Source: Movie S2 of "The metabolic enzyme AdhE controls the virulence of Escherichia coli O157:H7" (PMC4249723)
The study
The authors delete adhE, a gene for a metabolic enzyme (acetaldehyde-CoA and alcohol dehydrogenase), from enterohaemorrhagic Escherichia coli O157:H7, and compare the mutant with its wild-type parent (strain TUV93-0) in growth, surface structures, behaviour and infection.

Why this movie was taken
It shows the wild-type parent only, as the reference for bacterial behaviour in liquid. Bacteria were cultured in tryptone broth at 30°C. They carry a plasmid expressing red fluorescent protein (RFP), which marks the cell bodies red and allowed imaging for longer periods; companion movies used a green dye to show flagella, and no green label is apparent in the frames seen here. Single panel, real-time fluorescence imaging on a Zeiss Axioimager microscope. Frame interval and scale are not given, and no clock or scale bar is visible in the frames seen.

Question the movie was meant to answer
How do individual wild-type bacteria behave over time in liquid, and do they move, and if so in what way?

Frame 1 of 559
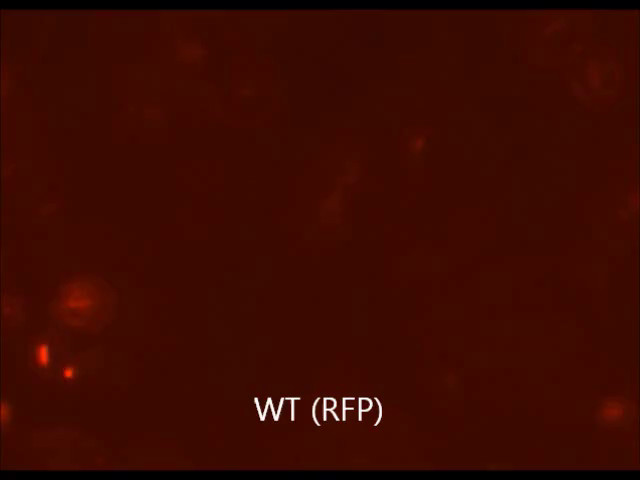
These are wild-type enterohaemorrhagic *E. coli* O157:H7, rod-shaped cells suspended in liquid, each filled with plasmid-encoded RFP that reports the cell body but not the appendages that might drive it. In *E. coli* generally, several flagella emerge from the sides of the cell, each turned by a membrane motor powered by protons flowing inward. When the motors turn counterclockwise the filaments bundle and push the cell forward in a run; when one or more reverse, the bundle comes apart and the cell tumbles to a new heading. A cell without working flagella would only jiggle and rotate by Brownian motion, or drift with the fluid. The movie asks which of these the parent strain does, as the reference for the adhE mutant.

At this moment the bacteria are sparse and spread through the depth of the liquid. One cell lies in the focal plane as a short, sharp rod; its compact neighbour is probably a rod seen nearly end-on, though a shorter cell is possible. The fainter, ringed haloes nearby and elsewhere are most likely cells above or below focus, so their width is not cell size. Cells are therefore free to lie at different orientations, but a single frame cannot show whether any is swimming; flagella are unlabelled here.

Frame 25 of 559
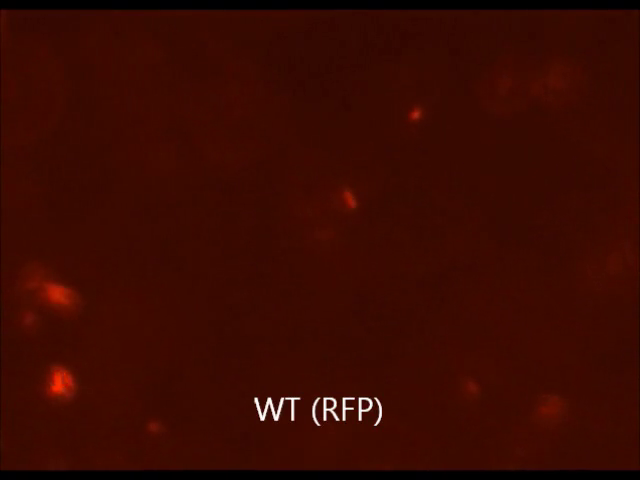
The bacteria are moving independently, which points to self-propulsion rather than a shared current. One cell at lower right runs leftward for about four body lengths, first dipping, then turning upward by roughly 55–60° and passing out of focus. Its body swings round with the new heading and it hardly slows, so this is probably a curved run, though a brief tumble at the bend is possible. Over the same interval, the upper-central cell climbs while the mid-field cell descends and sharpens into a rod. Steady progress over several body lengths is hard to explain by Brownian jitter, so flagella are probably driving at least some cells, though local eddies cannot be excluded.

The close pair at lower left advances more slowly while turning out of plane: the brighter cell repeatedly appears as a rod, then a disc. Its neighbour elongates too, supporting the earlier end-on reading. Such wobbling could come from an off-axis flagellar bundle and the body's counter-rotation, although passive tumbling remains possible. The two finally overlap in projection; whether they touch is unclear. No clear run-and-tumble sequence is visible yet.

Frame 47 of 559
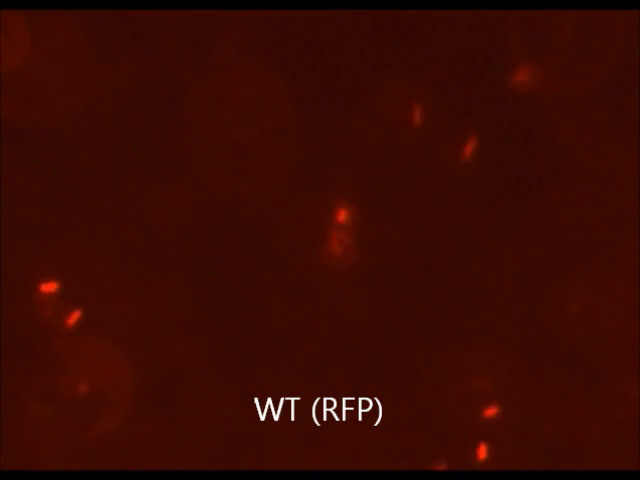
The bacteria now split into cells that travel and cells that mostly turn on the spot. One cell at upper right moves about three body lengths diagonally downward, sharpening from a halo into a rod, while another enters from the lower edge heading upward. These opposing headings weaken a shared-current explanation and favour flagellar propulsion.

By contrast, the upper-central cell, which had been climbing, rotates with almost no net displacement. The mid-field cell goes from rod to end-on spot to a differently tilted rod, also nearly in place. If playback is real time, that quick turn seems fast for Brownian rotation and could be wobble or tumbling as a motor reverses, but no new run follows to confirm a tumble.

Swimming is three-dimensional: the overlapping lower-left pair leaves focus as a steadily widening ring, probably moving along the optical axis, though sinking is possible. Above them, a second rod emerges from a haze and passes its neighbour.

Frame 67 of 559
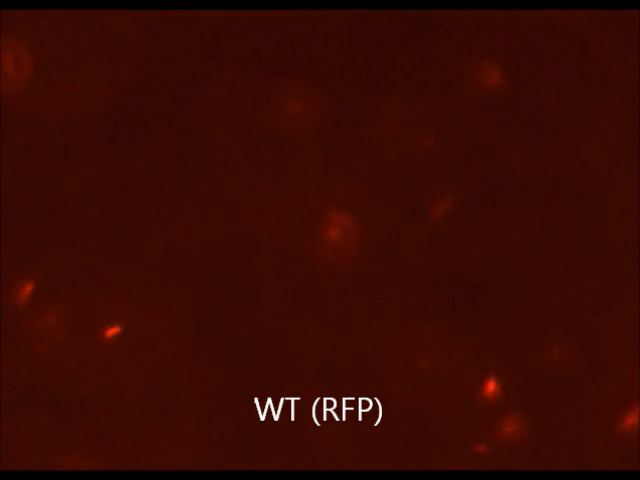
The bacteria keep their paths while their bodies rock, which favours wobbling swimming over tumbling. The rod at upper right continues down its earlier diagonal for about three more body lengths, its long axis swinging repeatedly between upright and slanted before it fades out of focus. A tumble should change the heading; here only the body angle changes, as expected if an off-axis flagellar bundle makes the body precess, although the flagella remain unseen.

Neighbours also choose separate courses. At lower right, one cell climbs about three body lengths past another, which drifts slightly and blurs as it leaves focus; they come side by side and separate without sticking. The left-hand pair diverges, one cell swivelling as it travels about two body lengths. Such opposed motion within a few micrometres (my estimate) argues further against a shared current.

The upper-central cell now goes back the way it came. It first climbed nearly two body lengths, then stalled while its body turned, and here it descends by more than one body length as it fades. That out-and-back path is a possible reorientation, perhaps after a motor switch. It is slow and partly out of focus, so slow steering or motion in depth could also explain it, and I do not count it as a clear run–tumble–run.

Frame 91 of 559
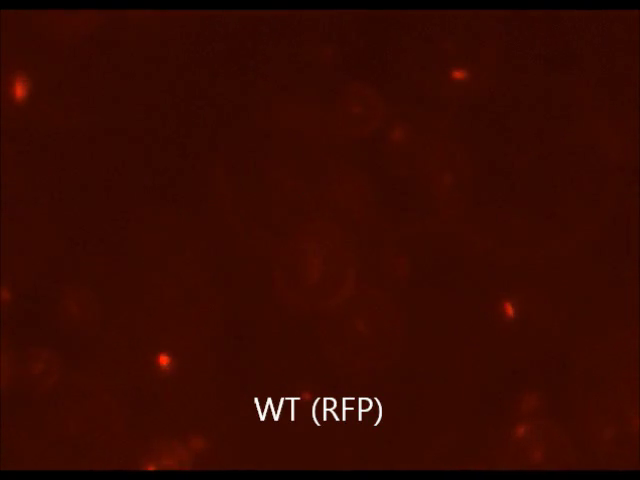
The bacteria are still in sustained runs, as expected while most motors on a cell turn counterclockwise and keep the flagella bundled. At lower right, the climbing cell adds about four body lengths on a gently curving path at an almost constant speed, so its thrust is steady. The left-hand cell travels about three body lengths in a different direction, rightward and downward, while its slower partner edges out of view to the left.

The left-hand cell also strengthens the wobble reading. Its body switches between slanted and nearly upright and back, the cycle repeating about every four successive images, then appears almost end-on, yet its heading barely changes. Random rotation should not look so regular, so the body is probably precessing around an off-axis bundle; its true rate remains uncertain because a faster rotation sampled this sparsely could give the same pattern.

Other cells change depth: one at upper left sharpens from a ring into a rod, while the central cell spreads into a wide, faint ring. No run–tumble–run is evident.

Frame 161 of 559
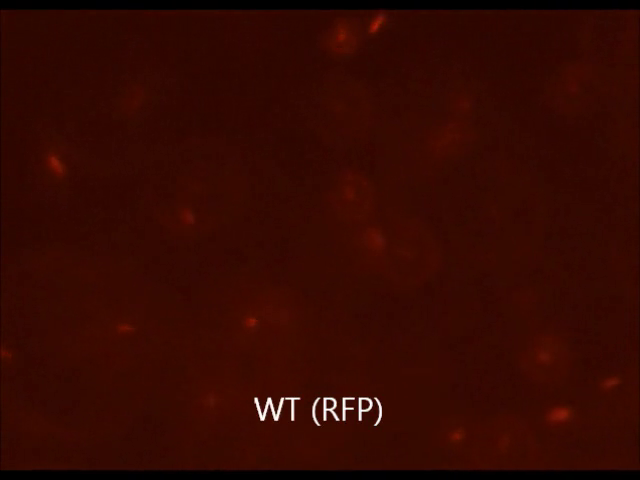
The bacteria keep swimming, each on its own heading, and they differ in speed. The climbing cell on the right covers about six more body lengths before it fades from focus, while the upper-left rod descends steadily at less than half its pace. Flagellar number, bundle quality or motor speed could explain the gap, but so could motion along the optical axis. Meanwhile, another cell enters from the lower right and swims leftward for three to four body lengths, so a common current remains a poor explanation.

Wobble also varies between cells. A rod entering near the upper left descends almost straight while its axis tilts widely to either side, as precession would produce. Its slower upper-left neighbour rocks less, about 20° either side of its path, but with a strikingly regular beat, returning to the same tilt about every seven images. Brownian rotation would not keep such time.

Some runs bend strongly. A cell left of centre sharpens from haze, swims leftward, then swerves upward by about 75° within three body lengths without slowing, its body swinging round with the path. The upper-right cell bends more gently from a leftward to a more upward course over about five body lengths. With no stop, both are probably curved runs, though a brief tumble cannot be excluded.

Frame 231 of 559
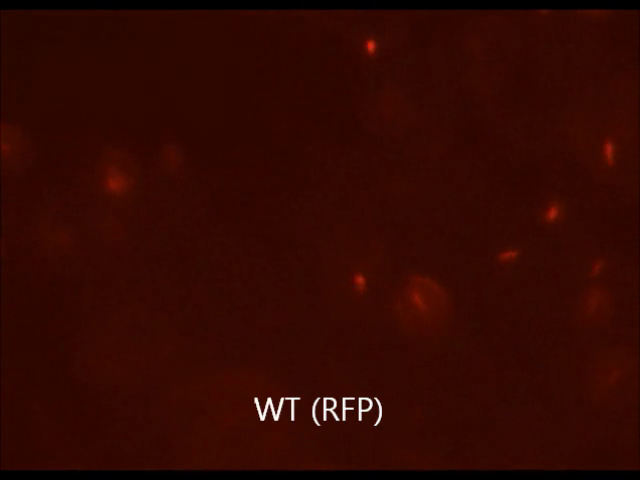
The bacteria are swimming through depth as well as across the focal plane, as continuously thrusting flagella would carry them in bulk liquid. The central cell rises out of haze, sharpens into a bright rod, then spreads into a widening ring while advancing about three body lengths on much the same heading. Its fading therefore more likely reflects vertical motion than RFP loss. A second cell passes it closely in nearly the opposite direction, again arguing against a shared current.

To its right, a cell travels about three body lengths while its axis tilts alternately to either side of its path, strengthening the case for precession around an off-axis bundle. At lower right, three cells pass close together and then separate without visible adhesion.

Near the right edge, a rod descends about two body lengths with its long axis along its path, then nearly stops while the body looks shorter and swings upright. A tumble could begin this way, but so could the body turning partly toward the optical axis on a winding path.

At the left, an apparent right-angle turn is probably two cells crossing: the descending rod fades as another enters from the edge and swims rightward. It is not good evidence for a tumble, and no complete run–tumble–run is seen.

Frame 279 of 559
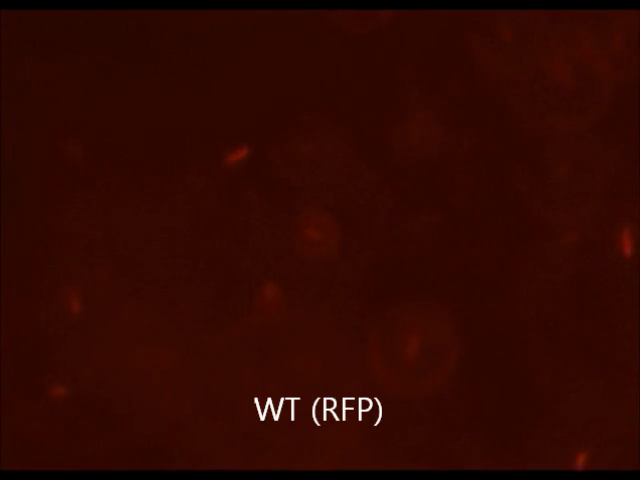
A bacterium near the centre now reverses its direction in depth. Its ring, already widening earlier, spreads to more than twice its width, then narrows by about a fifth while the body keeps drifting down, about two body lengths in all. Its core can be followed throughout, and in-focus rods elsewhere stay sharp, so the cell probably swam away from focus and turned back. A tumble could do this when a motor switches to clockwise, but its sideways drift hardly changes direction, so a curved run or turning at a glass surface fits at least as well.

The right-edge rod also changes course. After its near-stop the body finishes swinging to the opposite slant, and it descends rightward about two body lengths; then it swings back and descends leftward as far again. The body follows each leg and looks shorter at each corner, so this is probably a wide corkscrew seen from the side, although successive small tumbles remain possible.

Most other cells hold their runs. The left-hand swimmer continues rightward for five to six body lengths, blurring and then sharpening into a rod, as its near-overlapping neighbour leaves the opposite way. The central cell climbs leftward almost straight and becomes ringed, while another descends toward the lower right edge. Fewer sharp rods remain, probably because swimmers changed depth, with some bleaching of RFP also possible.

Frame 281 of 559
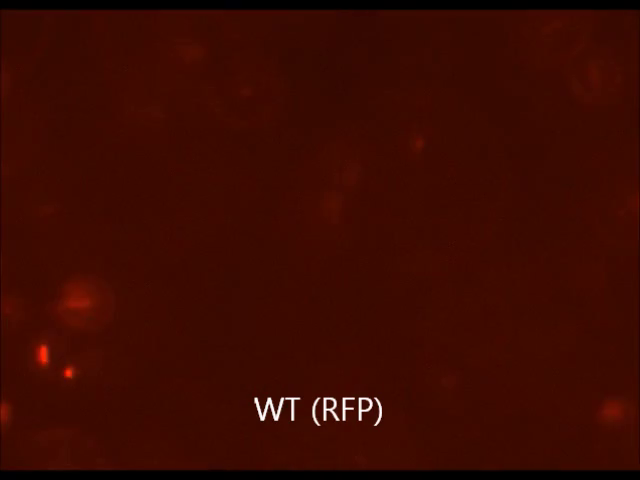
The bacteria did not make this change by swimming: every cell is replaced at once between two neighbouring frames, after a frame in which almost nothing moved. No flagellar motor could move a whole population like this, so this is a break in the recording and no cell can be followed across it. The new scene, with a sharp rod and a compact neighbour beside ringed, out-of-focus cells at lower left, matches the opening description, so the clip has probably restarted; a fresh field is possible. If it is a replay, later runs are not independent evidence of swimming.

The returning cells carry a visibly stronger RFP signal than those just before the break, and the diffuse background between them is stronger by about a fifth as well. Changes of depth alone would not dim the whole field, so photobleaching probably contributed to the earlier fading, although a different field or exposure could also explain the jump.

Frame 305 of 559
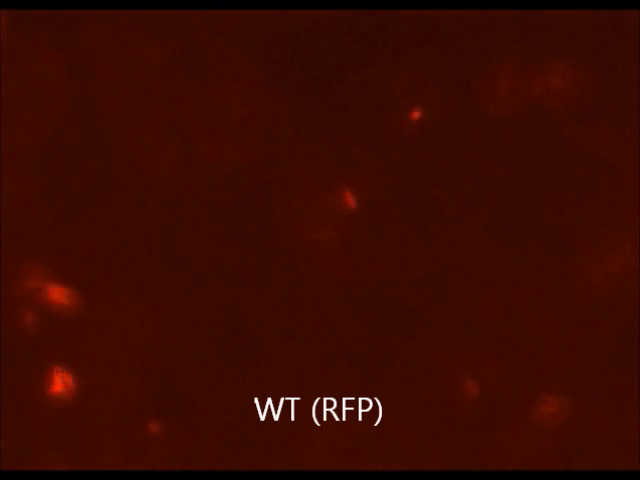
The bacteria repeat the swimming seen at the start, so this is almost certainly a replay and adds no independent evidence of motility. The lower-right cell again runs leftward about three body lengths, the upper-central cell climbs, the mid-field cell sharpens as it descends, and the lower-left pair converges and overlaps. Separate cells would not reproduce the same set of paths by chance. A fresh field is now unlikely, and the signal jump at the break probably reflects dimming during the recording, by bleaching, depth changes or both.

A second look sharpens one point: the brighter cell of the pair alternates fairly evenly between rod and disc before blurring, while advancing only a body length or two. Such regularity fits flagella-driven precession better than Brownian rotation, although the large swing implies a wide wobble and sampling may hide a faster rate. Above it, a ringed cell drifts leftward about one body length, tilts and comes closer to focus.

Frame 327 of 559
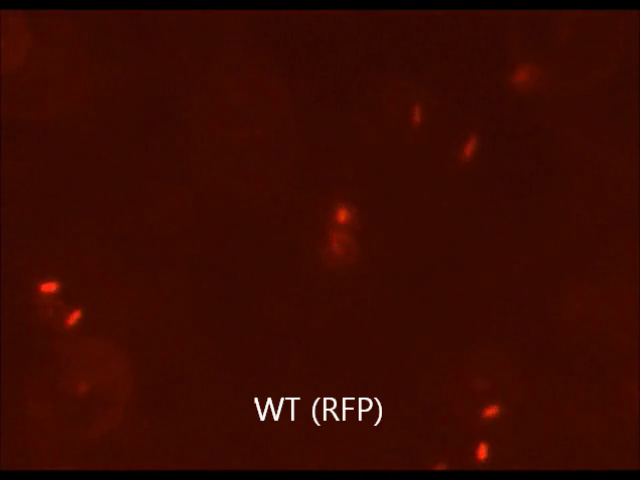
The bacteria are replaying an interval already described, so no new swimmers count. A second look, though, makes swimming along the optical axis more convincing. Just below the mid-field cell, a companion I had missed rises out of haze, sharpens to a compact spot and defocuses into a small ring, with less than about one body length of sideways shift. It probably crosses the focal plane nearly end-on, along its long axis.

At lower left the defocus ring keeps widening fairly evenly, as steady axial travel would produce. I earlier allowed sinking, but unaided *E. coli* sediment so slowly that it is unlikely if playback is real time.

The mid-field cell alternates rod, spot, opposite-tilted rod and spot again, which favours precession over the tumble I considered. The upper-central cell instead turns progressively from slanted to upright with little displacement. That is not clearly wobble, and could be passive rotation or slow steering.

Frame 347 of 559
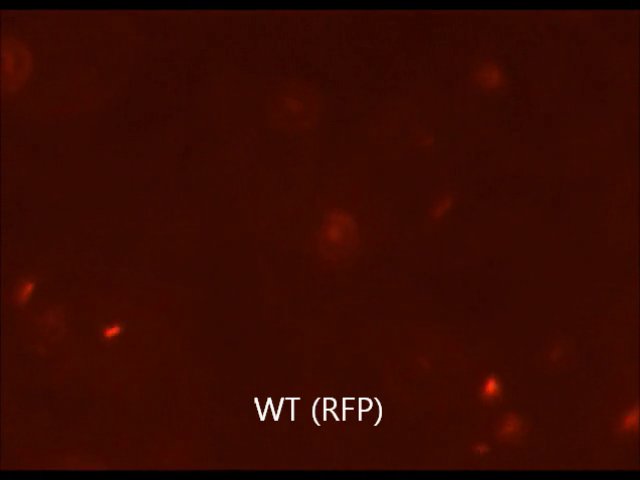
The bacteria are again replaying swimming already described, so these runs do not add to the count, but a second look adds detail. At lower right, a third cell I had not mentioned enters from below and travels steadily rightward and slightly upward for about two body lengths, while the climbing cell passes its blurring neighbour. The climber's path hardly bends at this close pass, so any hydrodynamic or adhesive interaction is too weak to show here.

Near the centre, the compact spot becomes haze within a few frames and merges in projection with its companion's blur, with little sideways shift. That fits an end-on cell driving itself quickly out of focus, rather than bleaching.

The upper-central cell complicates my last reading: after becoming upright it tilts strongly again while descending just over a body length, back along its earlier climb, and fading. A steady return like this is more than passive rotation would give, so it probably steers or reverses slowly; a weak local eddy remains possible. No cell shows a clear run–tumble–run.

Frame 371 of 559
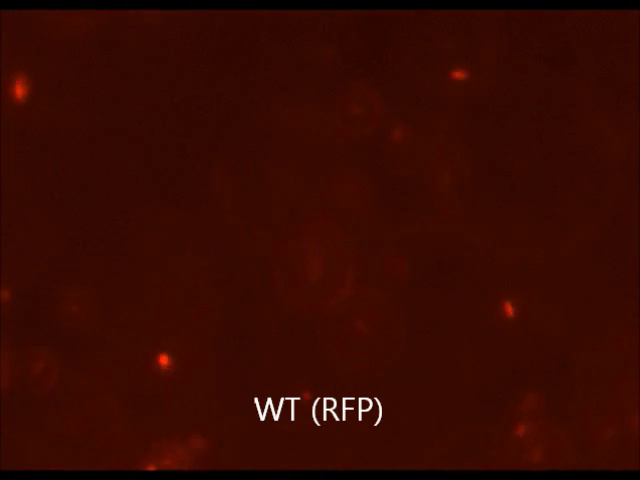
The bacteria are again replaying runs already described, so this adds no independent swimmers. The lower-right climber advances in nearly even steps; where it seems to jump farther, the left-hand swimmer and the upper-right cell jump too. Unlinked cells should not accelerate together, so this is uneven image timing rather than a faster motor.

The left-hand cell alternates strikingly evenly between slanted and nearly upright along a steady rightward, downward course, then appears almost end-on in the final step. That fits body precession around an off-axis flagellar bundle, as wobble is explained in other swimming bacteria with several flagella (PMC6126814); the sampling could hide a faster rate, and uneven timing could explain the broken alternation.

Below and right of the wide central ring, a blurred cell I had missed travels leftward about three body lengths. Its ring first tightens and then broadens, suggesting an oblique path that nears focus and then leaves it. No clear run–tumble–run appears.

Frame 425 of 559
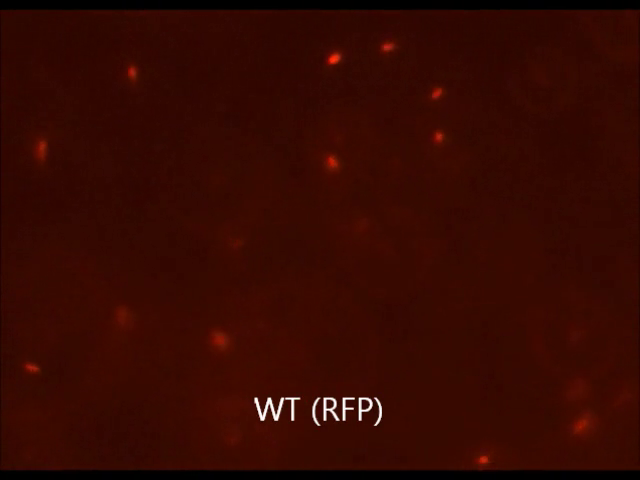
The bacteria are replaying runs already described, so none counts as new, but they show how swimming restocks the focal plane. A wide-ringed cell in the upper centre moves rightward four to five body lengths while its ring shrinks steadily into a sharp rod, and other rods sharpen around it. They were dim because they were out of focus, not because they had lost RFP, so depth changes explain much of the earlier fading.

The rod descending near the upper left is clearly longer than its neighbours, perhaps a cell nearing division. It slants one way, then the other, then back, and finally looks about half as long, on almost the same heading. This fits three-dimensional precession rather than tumbling.

The cell that swerves left of centre is worth a second look. It sharpens from a bright haze, runs leftward, then turns upward by about 75° without slowing, its body swinging with the path before it fades. That continuity favours a curved run over a tumble. It may be the blurred central cell that had seemed to be leaving focus, in which case its depth course reversed, but overlapping blurs make the identity uncertain. No clear run–tumble–run appears.

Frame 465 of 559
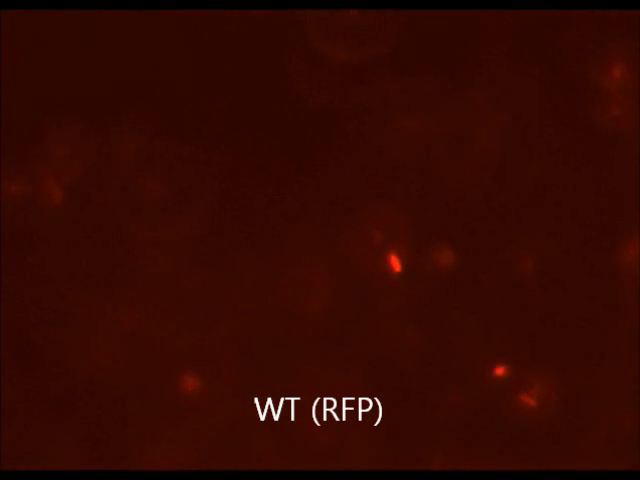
The bacteria are exchanging places in the focal plane as they swim, still in replay. The central cell comes out of haze about two and a half body lengths down and to the right, brightening to a compact spot and then a full-length rod. It is probably levelling into the plane, and its strong RFP signal this late in the sequence argues against bleaching as the main cause of dimming. Meanwhile, cells that were sharp near the top spread into rings or leave upward, and others fade elsewhere.

At lower right, one cell swims leftward about three body lengths while its axis swings progressively from one slant through horizontal to the opposite slant. Its heading barely changes, so this is not a tumble, but one slow swing does not show the alternation expected of precession; sparse sampling may hide it. A neighbour sharpens from a ring over roughly four body lengths, and the two close in without visible contact. Both go left, yet the central cell goes right, so a shared current remains unlikely.

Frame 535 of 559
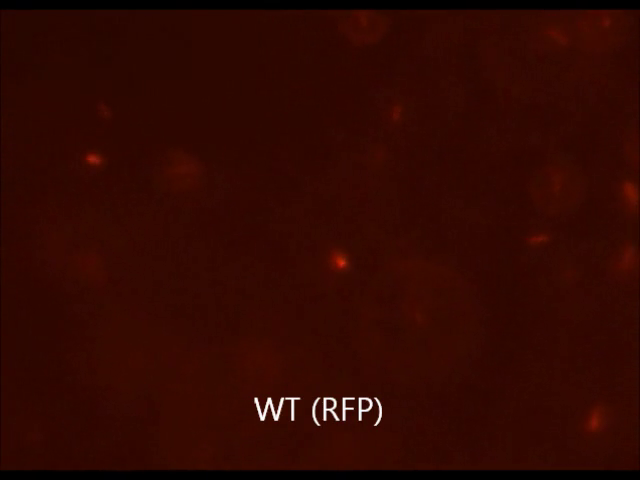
The bacteria are still replaying known runs, but the central cell now gives the clearest view of a steady swim in depth. Its defocus ring widens to roughly six body lengths, while its sideways advance, about three body lengths in all, shrinks late on. That fits sustained flagellar thrust along a steepening path. The ring is still growing up to this point, only more slowly near the end.

The rod near the right edge again turns its first corner: it descends leftward with its body along the path, nearly stops while it looks shorter and swings round, then descends rightward at the opposite slant. The shortening shows the body tilting toward the optical axis at the corner, which suits a winding, corkscrew-like path, though a tumble is not excluded.

Swimmers also cross without deflecting. A rod emerges beneath the central cell and passes it up and leftward, keeping its heading. Just right of centre, a cell travels about five body lengths rightward as its axis tilts to alternate sides, more loosely later, consistent with wobble. At the left, a cell swims rightward at an even pace, sharpening then ringing as it crosses the focal plane. No complete run–tumble–run is clear.

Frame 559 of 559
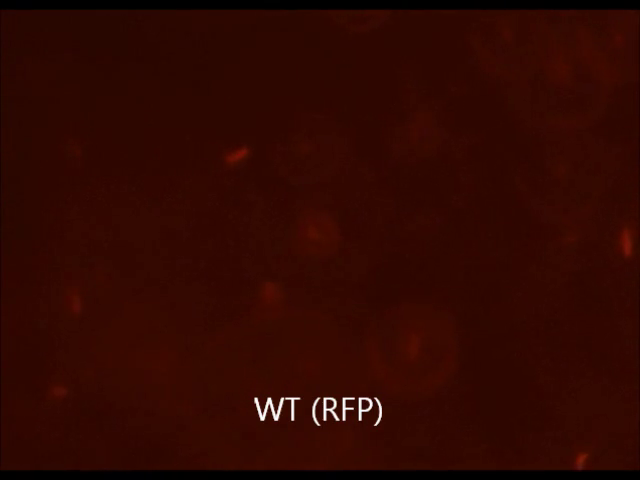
The wide-ringed bacterium in the centre turns back toward focus, the movie's best sign of a reversal in depth. Its defocus ring reaches its greatest width early in this interval, then narrows by about a fifth while the same faint core drifts down by one to two body lengths. Crossing the focal plane would narrow a ring before widening it; this one widened and then narrowed, and in-focus cells elsewhere stay sharp, so a true depth reversal is likely. The sideways drift continues on much the same line, so a curved run or a turn at a glass surface fits at least as well as a motor switch and tumble; the unseen flagella cannot decide.

Elsewhere the replayed runs continue. The left-hand swimmer sharpens into a rod over nearly three body lengths, the bright central cell climbs leftward into a ring, and the leftmost cell alternates rod and spot before fading, consistent with wobble. The right-edge rod swings back to its first slant and descends leftward again, completing its zigzag.

Overall, the wild type appears motile, with independent three-dimensional runs most likely driven by flagella. Several runs bend strongly, but a complete run–tumble–run is never clearly seen.

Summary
Wild-type *E. coli* O157:H7 appear to swim through liquid as independent, self-propelled rods. In *E. coli* generally, proton-driven motors turn several flagella; counterclockwise rotation bundles them and drives a run, while reversal allows a tumble. Flagella are unlabelled here, so their role is inferred from RFP-filled bodies.

By frames 25–47 neighbouring cells travel on opposing headings over several body lengths, which a shared current or Brownian motion explains poorly. Through frames 67–161 they hold straight or curved courses at different apparent speeds, and several bodies rock regularly without changing heading, probably precessing around off-axis bundles. Some paths bend strongly: by about 55–60° near frame 15, by about 75° between frames 125 and 140, and in a zigzag near the right edge in frames 206–279. In frames 161–231 cells also rise into focus and leave it as widening rings, which shows movement in depth. By frame 279 one strongly defocused cell probably turns back toward focus.

Frame 281 restarts the sequence: frames 281 and 371 match frames 1 and 91. The second half is therefore a replay, useful for rechecking but not independent evidence. The whole field dims during the recording and brightens at the restart, so bleaching probably adds to the fading caused by depth.

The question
The movie answers the question partly. It shows clearly that many wild-type bacteria move: they make sustained, independently directed, three-dimensional runs, often with a rocking body (frames 1–279, replayed from 281). Some cells turn or drift with little lateral displacement, although motion in depth can hide swimming.

How they move is less certain. Flagellar propulsion is the likeliest explanation, but no filament is visible. Cells do change direction, mostly without stopping, which suggests curved or corkscrew runs. A complete run–tumble–run is never clear; the nearest candidates are the slow out-and-back path of the upper-central cell (frames 1–67), the near-stop at the right edge (frames 223–232) and the depth reversal (frames 258–279). Without a scale or frame interval I cannot give speeds or tumble rates, and without the mutant I cannot judge any effect of *adhE*.

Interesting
1. Some bodies rock with a regular beat on steady headings: the left-hand cell repeats about every four images (frames 61–91), and the upper-left rod about every seven, by about 20° either side (frames 88–180). In other bacteria with several flagella, wobble is attributed to the bundle pushing the body off axis (PMC6126814), and in a companion movie with visible flagella a swimming cell trails its filament at an angle while its body rocks. I am fairly confident of the regularity, less of the cause; only about every second frame is a new image, so the true rate may be faster. High-speed imaging with labelled flagella would test it.

2. Apparent speeds differ about threefold or more between cells (frames 1–161), possibly reflecting flagellar number, bundle quality or proton-motive force. The difference in projected motion is clear, but its cause is not, since depth motion shortens apparent paths. Three-dimensional tracking combined with flagellar counts and a membrane-potential dye could separate these.

3. Tumbles seem scarce although paths bend. Rare motor switching, short tracks, small unresolved tumbles or a nearby glass surface could explain this; in laboratory *E. coli*, cells with several flagella tumble less than independent motors would predict (PMC3917375). The right-edge rod looks shorter at both corners, as a wide corkscrew would (moderate confidence). Confidence is moderate for the depth reversal and low for its cause. Longer three-dimensional tracks far from glass, with a *cheY* mutant that rarely tumbles and a tumble-biased *cheZ* mutant as controls, would test it.

